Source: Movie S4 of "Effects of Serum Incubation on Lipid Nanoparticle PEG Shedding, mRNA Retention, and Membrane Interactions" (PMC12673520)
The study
The authors use fluorescence microscopy of single particles to test how incubation in 10% fetal bovine serum affects mRNA-carrying LNPs: their PEG-lipid coating, their mRNA cargo and their interaction with a model membrane. There are no cells in this assay.

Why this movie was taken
It follows the mRNA cargo of individual LNPs over time. LNPs are tethered by NeutrAvidin–biotin to PEG-coated glass in a microfluidic channel, imaged at room temperature with epifluorescence. Bright spots are Cy5 signal (labelled eGFP-mRNA in the LNPs). Left panel: pH 7.4 buffer only (control). Right panel: switch from buffer to 10% serum; in the paper, the switch is time 0. Liposome reference particles are also present and were excluded from the analysis; the first frame is labelled "Reference particles only". Later frames carry a clock in minutes, the last reading 184 min; 28 frames in all. Frame interval is not stated. Scale bar 10 µm.

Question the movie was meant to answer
Does the Cy5-mRNA signal of individual LNPs change over time after the switch to serum, compared with buffer only, and if so, how and when?

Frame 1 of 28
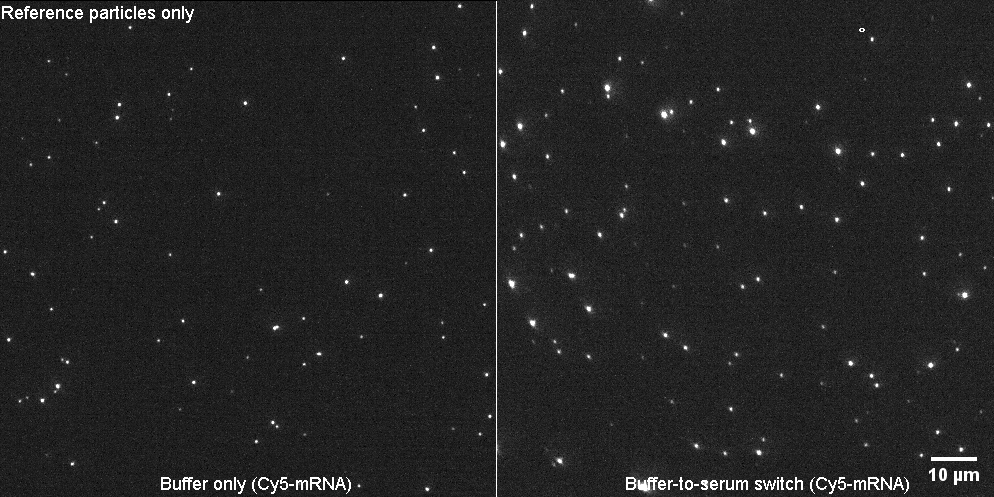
The system is a cell-free model of what happens to an mRNA-carrying lipid nanoparticle when it meets blood proteins. In LNPs of this type, ionizable lipid complexes the mRNA in a core with cholesterol and helper phospholipid, under a PEG-lipid shell. At pH 7.4 most of the ionizable lipid is uncharged, so the mRNA is held less by charge than at acidic pH, and the packed lipid also keeps it inside. In other work, serum strips PEG-lipid and adds a protein corona, and lipoproteins exchange lipids with the particles; serum nucleases can also cut exposed RNA. The experiment asks whether such changes cost each particle its cargo. A falling Cy5 signal could mean mRNA release or degradation, but also particle detachment or bleaching, which the buffer channel helps separate; a rise could mean dequenching as the cargo loosens.

At this moment no mRNA-LNPs are yet on the surface: the label says reference particles only, so the scattered, separate spots are liposomes, presumably tethered the same way. They are more numerous and often brighter in the channel destined for serum, so raw spot number or brightness cannot be compared between channels. These positions are what the analysis must exclude once LNPs bind.

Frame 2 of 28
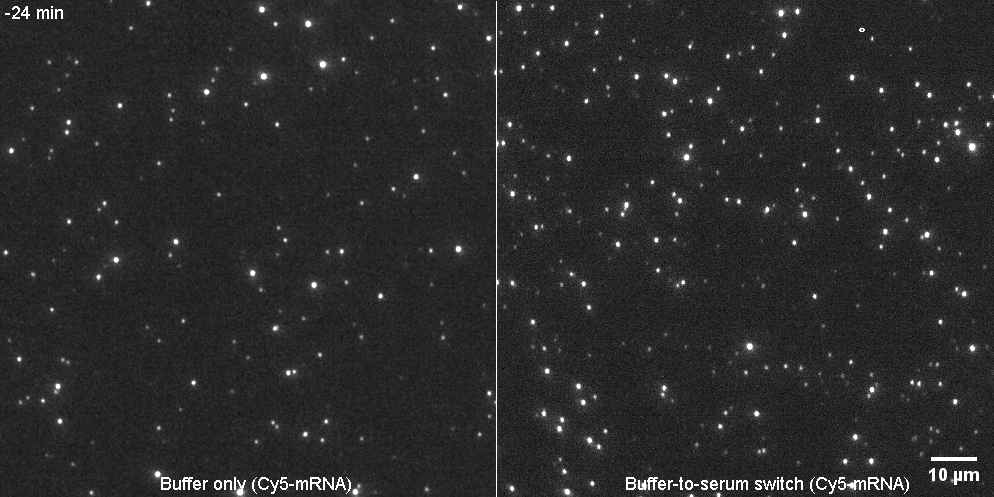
The mRNA-LNPs are now tethered, and each new spot is probably one particle, or a small cluster, carrying Cy5-mRNA. Spots appear where none stood before in both channels, more densely in the one destined for serum. Their brightness varies widely, probably because particles hold different numbers of mRNA copies and differ in dye labelling, quenching and size. LNP batches are known to be uneven in this way, so each particle needs to be compared with its own starting value.

Many reference liposomes keep their positions, so their tethers held through LNP loading. They have dimmed unequally, however: some of the brightest in the channel destined for serum are now faint, while neighbours stay bright. A change in display scaling alone would not do that; bleaching or partial loss of labelled material are possible, and the frames cannot separate them.

The clock reads −24 min, so serum has played no part. This is the baseline for judging cargo loss.

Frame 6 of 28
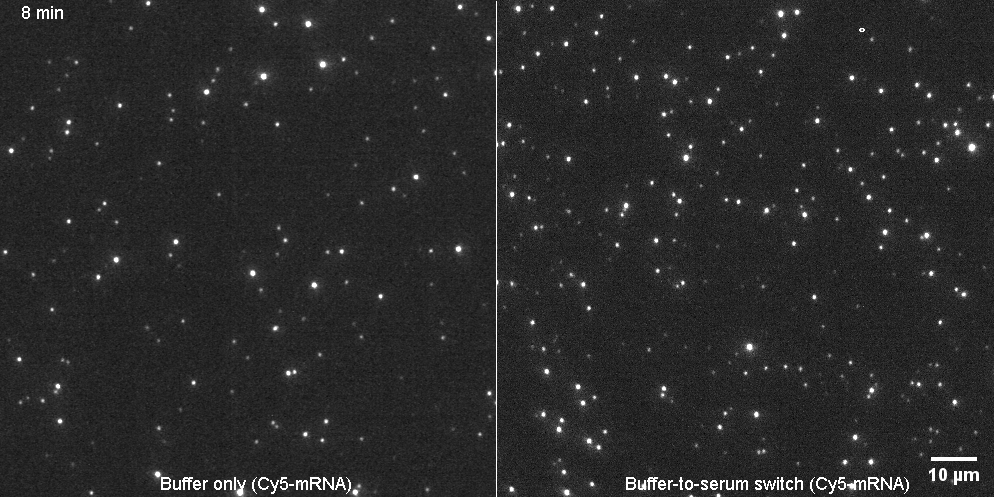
Within eight minutes of the switch, a minority of LNPs has already lost Cy5-mRNA signal in serum, while the rest hold. Among new particles, the typical one keeps about 97% of its pre-switch signal, but one in ten keeps only about 60% or less; the moderately bright and dim ones are hit hardest, several falling by about 60–75% in this one interval. In buffer, nearly all LNPs are unchanged. LNP signals were flat from −24 to 0 min, so LNP bleaching and tether failure are slow here. The reference liposomes do fade steadily, but alike in both channels, so serum has not simply dimmed Cy5 everywhere.

One bright serum particle near the edge of the field, present through 0 min, is gone at 8 min. A companion movie of the same particles shows its PEG-lipid label vanishing too by about 4 min, so the whole particle probably detached. The other sudden losses leave a remnant in place, which fits partial mRNA escape better.

Serum proteins may already be adsorbing, but Cy5 on the mRNA does not report that. C14 PEG-lipids are known to leave LNPs quickly in serum (PMC9962341), so early weakening of the shell could let loosely held mRNA out.

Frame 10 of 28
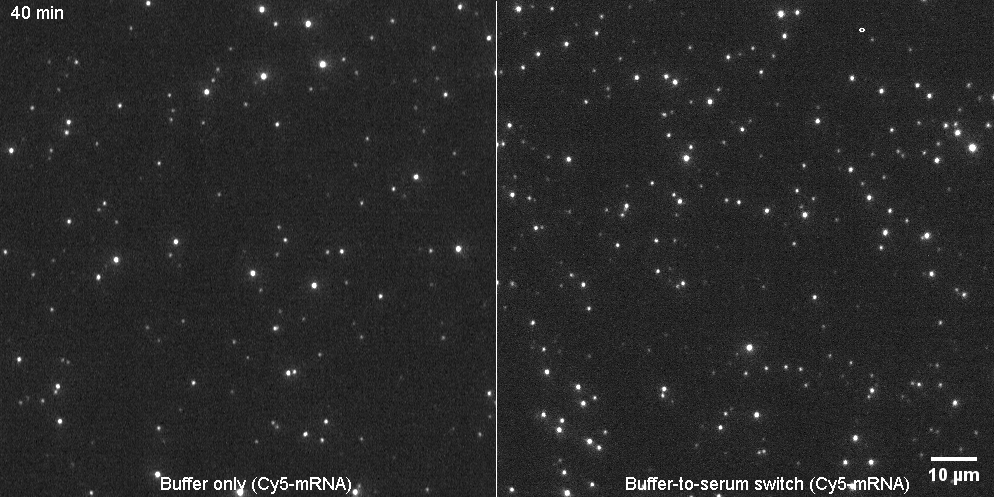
A large minority of the LNPs in serum has now lost part of its Cy5-mRNA signal, each at its own time: by 40 min about 40% are down by more than a quarter and about one in seven by more than half, against none in buffer. Moderate and dim particles carry most of the loss, keeping about 60% on average, while the brightest barely change even at their unclipped rims. Near the middle of the serum channel, one particle drops by 16 min and stays dim; a second keeps its signal at 16 min and drops by 24 min; a third is steady to 24 min and weakens over 32–40 min. Reference liposomes fade at the same pace in both channels, so bleaching or focus drift cannot explain the difference.

The dimmed particles keep their positions, and in the companion movie most keep much of their PEG-lipid label across the drop. That argues against whole-particle detachment or a cluster shedding a member, and favours partial mRNA escape. Serum lipid exchange or protein binding probably destabilises some particles, and nucleases could then cut what is exposed. Many losses fall within one interval, with similar numbers at 8, 16, 24 and 32 min, suggesting discrete events rather than steady leakage, though 8 min sampling cannot resolve their true speed.

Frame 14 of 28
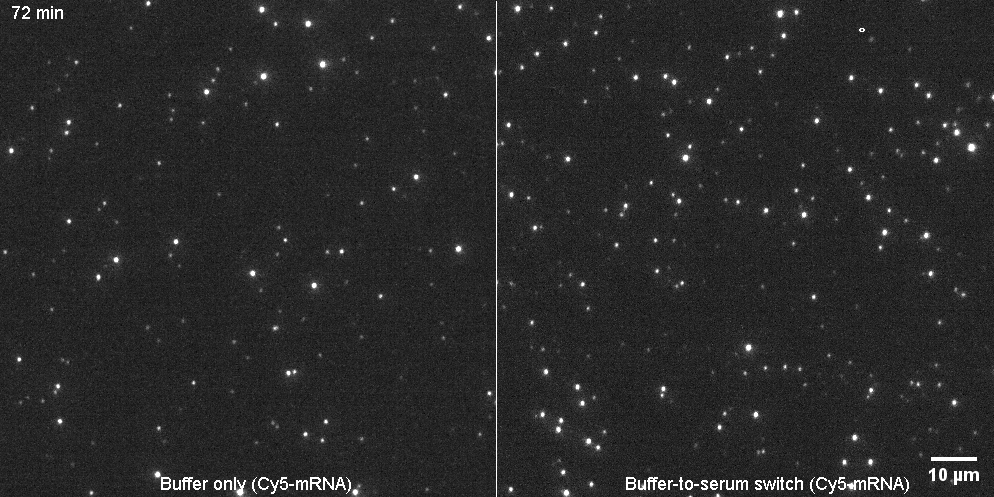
The burst of Cy5-mRNA loss in serum has now largely ended: the typical LNP stays near 80% of its starting signal from 40 to 72 min. The last cluster of stepwise losses falls between 40 and 48 min, when a few LNPs, including one beside a group of bright particles in the lower part of the serum channel, fall to about half and then hold that level in place. No further large step stands out up to 72 min. Moderate and dim particles stay near 55–60% and the brightest barely change, so loss depends on the individual particle, probably on its lipid packing or on how far serum has remodelled its shell, which this label cannot show. A plateau rather than a continuing decline suggests that serum empties a vulnerable pool of mRNA and leaves a better-protected one.

In buffer, LNPs are still at about 96%. The spots that clearly weaken there sit at reference positions, so they are liposomes, whose Cy5 fades alike in both channels; bleaching or spontaneous leakage from LNPs themselves is only a few percent. Nuclease cutting of exposed mRNA could also contribute in serum.

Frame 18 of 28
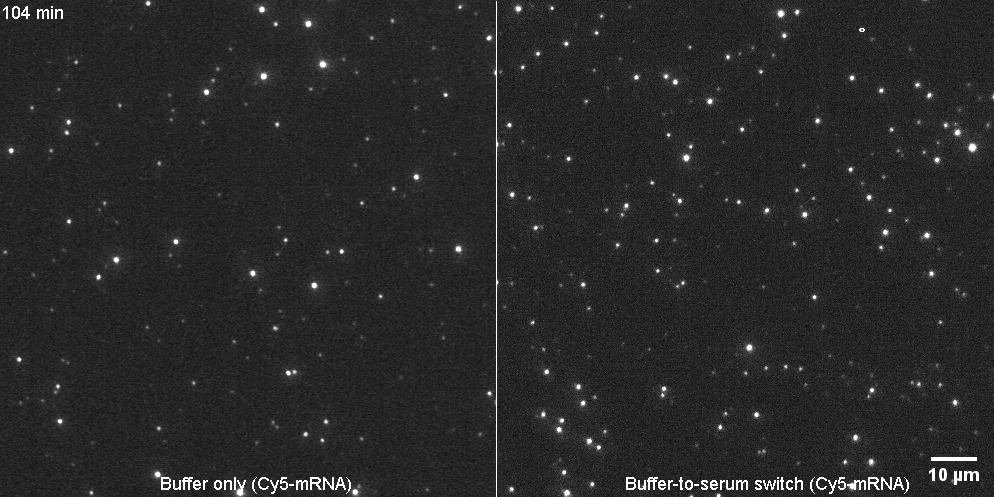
Most LNPs in serum change little from 72 to 104 min, so prolonged serum contact has not set off a delayed, collective release; the typical particle slips only from about 80% to 76% of its start, while buffer LNPs stay near 95%. A few particles still lose cargo in steps. A modest LNP beside the row of weak particles below a bright one holds to 88 min, then falls to less than half within one interval and stays as a remnant; another in the upper part of the serum channel halves between 96 and 104 min. One bright LNP also loses about a quarter over 80–96 min, at least as far as the clipped display shows.

The loss is thus rarer than in the first 48 min but of the same kind. The most vulnerable particles may already have lost cargo, leaving a population whose lipid packing still holds most of its mRNA, with an occasional late failure as serum keeps remodelling the shell. This remains a guess. In the companion movie, PEG-lipid keeps declining over this time, and these late mRNA drops come without a matching PEG drop, so the particles themselves stay tethered.

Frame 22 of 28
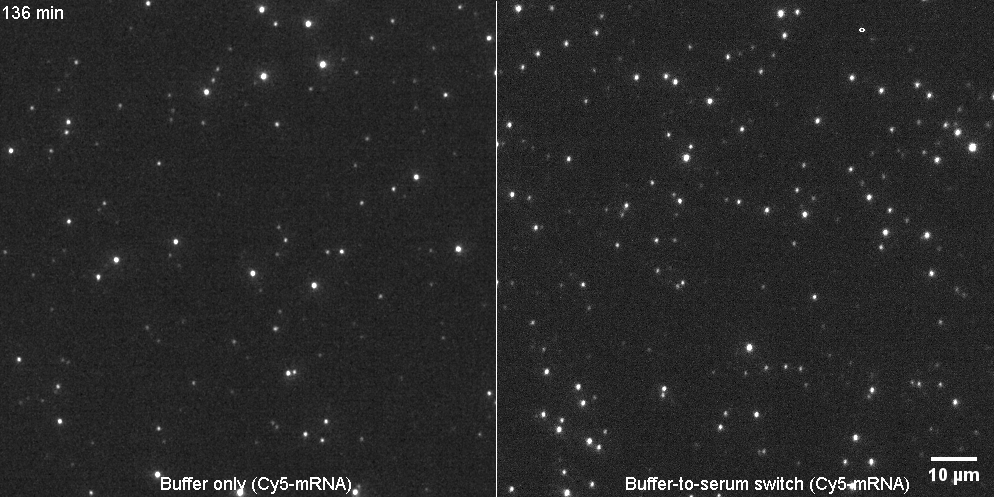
The LNPs in serum are still mostly holding their remaining Cy5-mRNA at 136 min; the typical particle goes only from about 76% to 72% of its start since 104 min. What is lost comes partly from a few late steps. One modest LNP in the upper half falls to less than half of its 120 min signal by 128 min, a member of the weak row below a bright LNP makes a second, smaller drop, and a particle at the end of that row loses about a third by 136 min. All stay in place, and their PEG-lipid label in the companion movie barely changes at the drop, so mRNA escape or breakdown fits better than detachment.

Buffer LNPs do not show this behaviour: they remain near 94% with no comparable step. The mid-brightness buffer spots that fade to weak remnants are reference liposomes, and the liposomes in the serum channel fade just as much. Their slow dimming is a property of that label, probably bleaching, and should not be counted as cargo leakage. The stability of the brightest LNPs is harder to judge, since display saturation hides change at their centres, but their unclipped rims are also nearly steady.

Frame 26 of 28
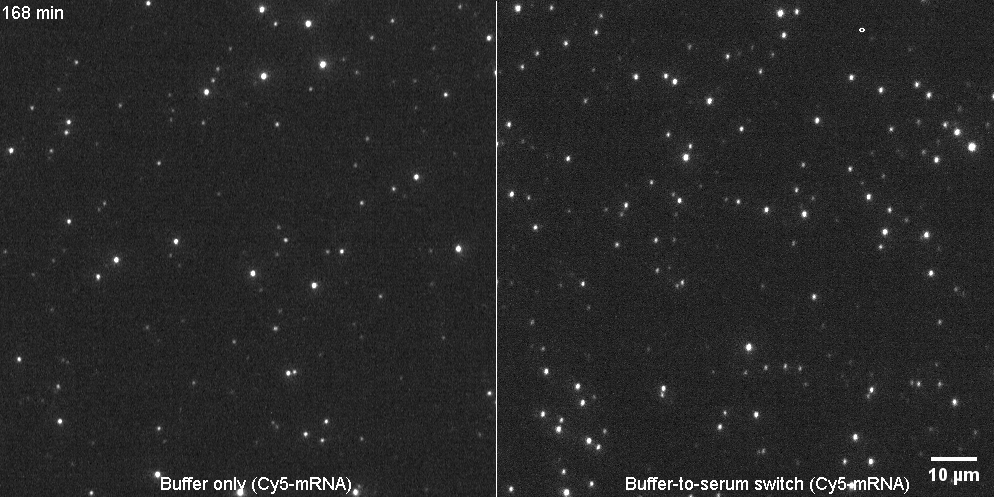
Most LNPs in serum are near a plateau at 168 min, with the typical particle at about 69% of its starting Cy5-mRNA signal against 72% at 136 min, while buffer LNPs stay above 90%. The mid-brightness particles are the most informative, because the display does not clip them; in serum these now average about 40–45% of their start, in buffer nearly 90%. Isolated losses continue: one bright LNP that had been steady throughout drops by about a third between 152 and 160 min and stays there, and a modest one drops by about 152 min. No buffer LNP shows a comparable step.

The great majority of the stepwise losses therefore remain those of the first 48 min of serum, with a thin tail afterwards. That pattern suggests serum quickly destabilised a vulnerable set of particles, probably through lipid exchange or protein binding, and left cores that resist further release but can still occasionally fail. The signal cannot show whether the retained mRNA is intact, since Cy5 fragments still trapped in lipid would look the same.

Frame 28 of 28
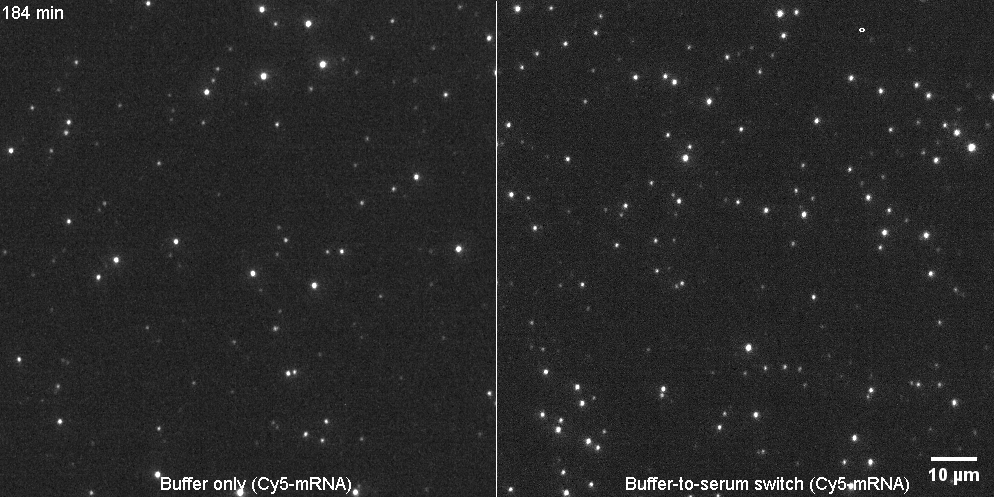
The LNPs in serum end the experiment much as they were at 168 min, with no visible further loss of Cy5-mRNA. Bright, mid-brightness and faint particles keep their places and nearly their signal through 184 min, including the weak row below the bright LNP, and the buffer LNPs do the same. Tethers and remaining cargo therefore both hold late in serum exposure.

Over three hours, serum caused no wholesale release but a substantial partial one. About 60% of LNPs in serum end below three-quarters of their starting signal and about a third below half; in buffer the figures are about 9% and none. The greater number of particles in the serum channel does not explain this, because each is compared with its own start, and reference positions are set aside. The losses were particle-specific, mostly stepwise in the first 48 min, and heaviest in modest particles, consistent with lipid exchange or protein binding loosening weakly held cargo. Retained Cy5 does not rule out corona formation or PEG-lipid loss; in the companion movie most PEG-lipid label is gone by this time, so LNPs can lose most of their PEG label and still hold much of their mRNA.

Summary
Each tethered LNP holds Cy5-mRNA in a core of ionizable lipid, cholesterol and phospholipid under a PEG-lipid shell. Serum is known from other work to strip short-chain PEG-lipid (PMC9962341) and to insert lipoproteins into the LNP membrane (PMC13523733), and this can loosen the cargo. The first frame shows only reference liposomes; LNPs were bound by −24 min and stayed stable to 0 min. Within 8 min of serum, some LNPs had already lost signal, and by 40 min about 40% were down by more than a quarter, many in a single 8 min interval and leaving remnants in place. Loss then nearly stopped from 48 to 88 min, and after that only occasional particles dropped, until both channels were almost steady at 168–184 min.

Spots that fade strongly in buffer sit at reference positions. They are liposomes, which fade alike in both channels; LNPs in buffer keep about 92% of their signal to the end.

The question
The movie answers yes: serum lowers the Cy5-mRNA signal of individual LNPs, early and unevenly. With reference positions excluded and each isolated particle compared with its own pre-switch value (154 LNPs in serum, 58 in buffer), the typical LNP in serum falls to about 80% by 40 min and 69% by the end, against 98% and 92% in buffer. About a third of serum LNPs lose more than half, and none in buffer do. Unclipped, moderate and dim LNPs fall to about 60% by 40 min and 40% at the end, while the rims of the brightest change little. Clipping means the overall average is a lower bound on the loss, and there is only one field per condition. Cy5 alone cannot separate mRNA release from degradation with loss of labelled fragments.

A companion movie follows the PEG-lipid label of the same particles. It falls to about 58% by 44 min and 29% by 180 min in serum, against 87% and 66% in buffer, so PEG-lipid goes on leaving after most mRNA loss has stopped. Most particles that drop in Cy5 keep part of their PEG signal, so they stay tethered; one bright particle lost both labels at the switch and probably detached.

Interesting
First, reference liposomes lose most of their Cy5 in both channels but mostly keep a second label seen in the companion movie, so they stay tethered. Their dye probably bleaches, whereas the LNP core may protect Cy5. I am sure of the fading and fairly sure it is not detachment, less sure of its cause. Varying the light dose, with dark intervals, would test bleaching.

Second, mRNA loss is stepwise and partial while PEG-lipid loss is gradual. LNPs may hold a loosely bound mRNA pool, released when a weakened shell fails, and a protected core pool. A cluster shedding one member is less likely, because PEG signal often falls much less than Cy5 across a drop. Confidence is moderate. Faster imaging of both labels would time the steps, and RNase inhibitors or nuclease-free lipoproteins would test nuclease against lipid exchange.

Third, loss is heavier among modest particles than the brightest, even judged at unclipped rims. Smaller particles expose more surface per cargo, so lipid exchange could affect them more; or one lost mRNA copy is simply a larger share of a small load. Confidence is low on the cause. Plotting absolute and fractional loss against size and starting intensity in unsaturated data would separate these.

